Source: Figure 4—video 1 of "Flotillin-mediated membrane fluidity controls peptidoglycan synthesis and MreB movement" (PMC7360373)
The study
The authors delete the genes for the membrane proteins flotillin A and T in the rod-shaped bacterium Bacillus subtilis, grow cells in rich or minimal medium or with a membrane-fluidising chemical, and examine membrane fluidity, cell wall (peptidoglycan) synthesis and the cytoskeletal protein MreB, which is linked to the wall-elongation machinery.

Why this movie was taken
It is one of six movies comparing MreB across strains and growth conditions. This one is the strain with flotillins intact (strain 4070), growing exponentially in rich LB medium at 37°C. The native mreB gene is deleted and the cells make a functional, xylose-induced mRFPruby-MreB fusion, so bright signal reports MreB. Single greyscale panel, TIRF microscopy (561 nm laser), which shows only fluorescence close to the coverslip. Images were taken 1 s apart for 30 s (the caption also gives a 2 s exposure, which does not fit this interval); playback is given as 15 frames per second. No scale bar or clock is visible.

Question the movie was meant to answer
Do MreB patches change position in these cells over time, and if so, in what direction and how fast?

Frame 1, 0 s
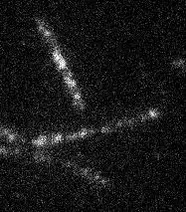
MreB, the bacterial actin homologue, is sitting in discrete patches along the membranes of these B. subtilis rods, which is the arrangement expected of cells that are elongating. In other work, MreB forms short filaments bound to the inner face of the membrane. These associate with the wall-elongation machinery (RodA, class B penicillin-binding proteins, MreC, MreD and RodZ). As this machinery inserts new peptidoglycan strands, it carries the filaments around the cell circumference, typically at tens of nanometres per second, so the rod lengthens without widening. Flotillins A and T, membrane scaffold proteins linked to membrane fluidity, are intact here, making this strain the reference for fast growth in rich medium.

mRFPruby-MreB is concentrated at several sites along the steep upper cell or chain and along the long rod below it, with weaker signal between. The narrow dim break in the lower rod may be a boundary between chained cells, though without a membrane marker that is a guess. Dimmer neighbours may hold less fusion protein or lie farther from the coverslip, since TIRF lights only the nearest membrane. One frame cannot show movement; patches driven by wall synthesis should cross the rod's width rather than slide along its length.

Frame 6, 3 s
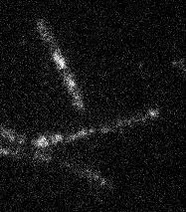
MreB is redistributing locally while most of its patches hold their place along the rods. In the upper cell or chain, the patch near the far tip and the one near the opposite end both weaken within the first second or so and stay weak, while the two strong patches between them persist. That selectivity argues against bleaching alone. The faded filaments may have been carried around the cell's curve, out of the thin lit layer, or they may have lost subunits; three seconds cannot separate these.

In the lower rod, the patch at its broad end becomes more compact, and the patch beside the possible cell boundary dims, though the boundary itself stays put. No patch clearly slides along a rod's length. At the tens of nanometres per second reported elsewhere, a filament would cover only about 100 nm in this time, a fraction of the cell's width, so circumferential travel is plausible but not yet demonstrated.

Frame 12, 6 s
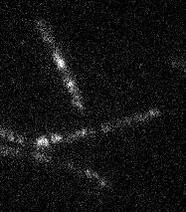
MreB keeps exchanging at some sites while its largest assemblies stay put, so the patches in these cells differ in how long they last. In the lower rod, the patch at the narrow far end fades steadily over the three seconds. The two patches at the broad end hold their positions and become more clearly separated as the signal between them drops. A patch in the dim neighbour at the edge of the field also fades by 5 s.

In the faint cell below, by contrast, MreB gathers into a more distinct patch from about 5 s. Gain in one cell alongside loss in others is hard to explain by bleaching alone. Filaments are probably turning into and out of the lit membrane as wall synthesis carries them around the cell, although local assembly and disassembly would look similar. The two strong patches in the upper cell barely shift; each may contain several unresolved filaments whose movements partly cancel. No patch yet shows a clear track across a rod, so neither direction nor speed can be read.

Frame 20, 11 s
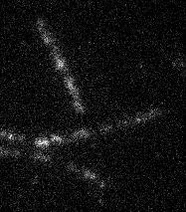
One MreB patch now moves in the direction expected of wall synthesis. In the faint lower cell, the inner patch appeared at the flank facing the lower rod at about 5 s; it strengthens and shifts to the midline by 11 s, with almost no movement along the cell, while the outer patch weakens. Wall-driven rotation predicts this; assembly and loss in place would not by itself carry the peak steadily sideways. The cell has no matching sideways drift.

Elsewhere MreB changes more in amount than position. The upper cell's strongest patch loses about a quarter of its signal from about 8 s without moving along the rod, roughly twice the loss of the cell as a whole. The second loses its bright core and merges into a more even streak toward the near end, as expected if several unresolved filaments are separating. A compact spot sharpens in the left-hand neighbour by 10 s, and MreB gathers at one flank just below the upper cell's far tip. Bleaching probably adds to the overall dimming but cannot produce these gains. In other work only about one-third of B. subtilis MreB patches show directed motion, at about 55 nm/s in LB (PMC5467245), so a mixture of moving and stationary patches is expected.

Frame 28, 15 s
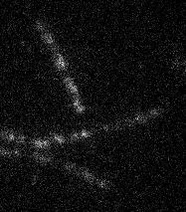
MreB patches are travelling across the rods in more than one direction. Just below the upper cell's far tip, the patch that gathered at one flank moves to about the midline between roughly 11 and 15 s. In the faint lower cell, the inner patch continues past the midline toward the flank away from the lower rod, dimming and spreading as it goes, while the outer patch recovers. Neither moves far along its cell, as wall-driven rotation predicts. Each wall-building complex is thought to move independently of its neighbours (PMC5854468), so motion need not be coordinated along a rod.

MreB also regathers at sites that had weakened. Beside the possible boundary in the lower rod, where signal dimmed early on, a diffuse patch resolves from about 13 s into a compact bright spot with a weaker one next to it. This spot forms near the midline with no visible approach from a flank, so local assembly, or the overlap of several filaments, remains possible there. Meanwhile the strongest patch at the broad end fades by more than a third, far more than the rod as a whole. In the upper cell, MreB gathers again near the lower end, and a gap opens between the streak and the stronger patch, which stays in place.

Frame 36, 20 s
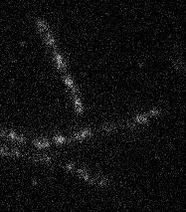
A MreB patch completes a resolved crossing of a rod. The inner patch of the faint lower cell, which appeared at the flank facing the lower rod at about 5 s, reaches the opposite flank by about 19–21 s. It covers most of the lit width in about 15 s and shifts much less along the cell. That is motion around the circumference, as expected of filaments carried by wall synthesis. If the lit strip is about 0.7 µm wide, a guess without a scale bar, this is roughly 40 nm/s, within the range of tens of nanometres per second reported elsewhere. In the same cell a separate inner spot becomes distinct by 19 s, while the outer patch weakens.

Other zones are refilled. Near the lower rod's narrow far end, where signal faded early, MreB strengthens inward of the original tip, with a weaker patch at the tip itself. This gain, late in a bleaching series, means MreB has rotated into the lit membrane or assembled there. The compact spot beside the possible boundary spreads into a short streak, while the next patch toward the broad end brightens. In the upper cell, the main patch's original core fades as signal just beside it, toward the far tip, strengthens, so the zone stays occupied probably by different filaments. The middle streak contracts to its upper part as the lower part dims after 18 s, and the end patch narrows.

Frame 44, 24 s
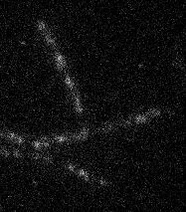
MreB begins another crossing in the faint lower cell. Its middle patch sharpens strongly beside the inner spot and moves from slightly off the midline, on the side facing the lower rod, to the midline by 24 s. This is the same direction as the patch that crossed this cell before it, whose remnant is now faint at the opposite flank. The inner spot stays put, so moving and stationary MreB lie side by side in one cell.

Beside the possible boundary in the lower rod, the short streak dims from about 22 s and becomes diffuse, extending more across the rod than along it. That would fit filaments spreading around the circumference, but the signal is too weak to reveal a track. The next patch toward the broad end shrinks by 24 s, while MreB at the broad end itself concentrates in the outer part of its patch. These opposing changes again exceed what bleaching explains. Rotation driven by wall synthesis is the likely cause of the middle patch's movement; at the other sites local assembly and loss would look the same.

The upper cell's two middle patches persist while the upper part of its end patch fades. No patch travels far along a rod.

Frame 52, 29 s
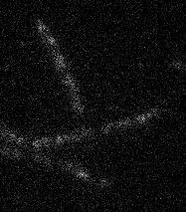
MreB is still moving around the rods as the recording ends. In the faint lower cell, the middle patch stays compact and carries on past the midline toward the flank away from the lower rod, reaching it at about 27–29 s. It moves somewhat more slowly than the earlier patch that crossed in the same direction. The stationary inner spot beside it fades from about 25 s.

Across the possible boundary in the lower rod, the diffuse patch on the broad-end side keeps fading, while on the other side a weak zone fills into a streak by 28–29 s, leaving the gap clearer. Nothing visibly crosses the gap, so the two sides probably change independently, as separate chained cells would. In the upper cell, the two middle patches lose their bright cores and the end patch becomes diffuse, but MreB holds up just below the far tip while the rest of the cell dims.

Bleaching probably contributes to the overall loss of contrast, but not to the gains or the sideways movement. Wall-driven rotation accounts best for the patches that cross; those that only brighten or fade may be rotating in and out of the lit membrane, or assembling and disassembling in place.

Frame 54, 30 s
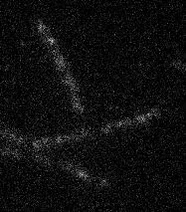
MreB shows no clear rearrangement in this last second. The same membrane zones stay occupied: the patch just below the upper cell's far tip, the middle patch of the faint lower cell, now lying off the midline, and the patches on both sides of the lower rod's possible boundary, where the gap remains. Small differences in brightness along the rods are no larger than the flicker between neighbouring frames, and the neighbours at the edges of the field remain diffuse.

This stability is expected: at the pace of the patch that crossed the faint cell earlier, MreB moves only about one-twentieth of the lit width in one second. Movement around the cell therefore shows only over many seconds, and the crossings remain the best evidence that part of this MreB is carried around the circumference. The patches that never crossed leave local assembly and loss open.

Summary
MreB forms short membrane-bound filaments that, in other work, move around the rod with the enzymes inserting new peptidoglycan, so the cell elongates without widening. Here, with flotillins intact and growth in rich medium, MreB occupied several discrete zones per cell, and some patches moved across the rods. The clearest appeared at one flank of the faint lower cell at about 5 s, reached the midline by 11 s and the opposite flank by 19–21 s; a second followed in the same direction from about 20 to 29 s. Just below the upper cell's far tip, another patch moved from a flank to the midline between about 11 and 15 s. Other zones changed without a visible track. The lower rod's far-end patch had faded by 6 s, and MreB regathered slightly inward of it by 20 s. A compact patch formed beside the possible cell boundary by 15 s and was faint by 30 s. Bleaching lowered overall signal but explains neither the gains nor the sideways movement. Wall-driven rotation best explains the crossings; local assembly and loss may act elsewhere.

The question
Yes, MreB patches change position, and the resolved movements run mainly across the rods, perpendicular to the long axis, with no convincing long travel along them. The clearest is in the faint lower cell: compare 5, 11 and 20 s. That patch crossed most of the lit width in about 15 s, roughly 5% of the width per second, and the other sideways movements were similar or slower. If the lit strip is about 0.7 µm wide, this is roughly 25–40 nm/s. That is an estimate, not a measurement, because there is no scale bar, the stated exposure and interval conflict, and projection understates speed near the flanks. It lies near the roughly 55 nm/s reported for directed MreB patches of B. subtilis in LB (PMC5467245). Most patches could not be followed across, so this movie gives a few examples rather than a population average.

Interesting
First, MreB stays sparse at the lower rod's gap throughout, while the signal on its two sides changes differently. This could be a septum between chained cells with independent MreB. I am moderately confident; a membrane dye or labelled FtsZ would test it.

Second, moving and stationary MreB lie side by side: in the faint cell, the inner spot stayed put from about 19 s until it faded while its neighbour crossed the rod. In other work only about one-third of patches show directed motion, the rest being diffusive or constrained (PMC5467245). The stationary spot could be filaments not engaged in synthesis, or overlapping filaments moving in opposite directions. Confidence is moderate; single-particle tracking, with and without blocking wall synthesis, could separate these.

Third, MreB zones outlast their contents. The upper cell's main zone stayed occupied, yet its original core faded as signal beside it strengthened at about 17–21 s, and MreB returned near the lower rod's far end by 20 s. Filaments may rotate in as others leave, or local membrane or curvature may favour binding. Confidence is low, since chance could suffice in crowded cells. Longer recordings compared with randomised positions, plus a membrane-fluidity dye, would test this.

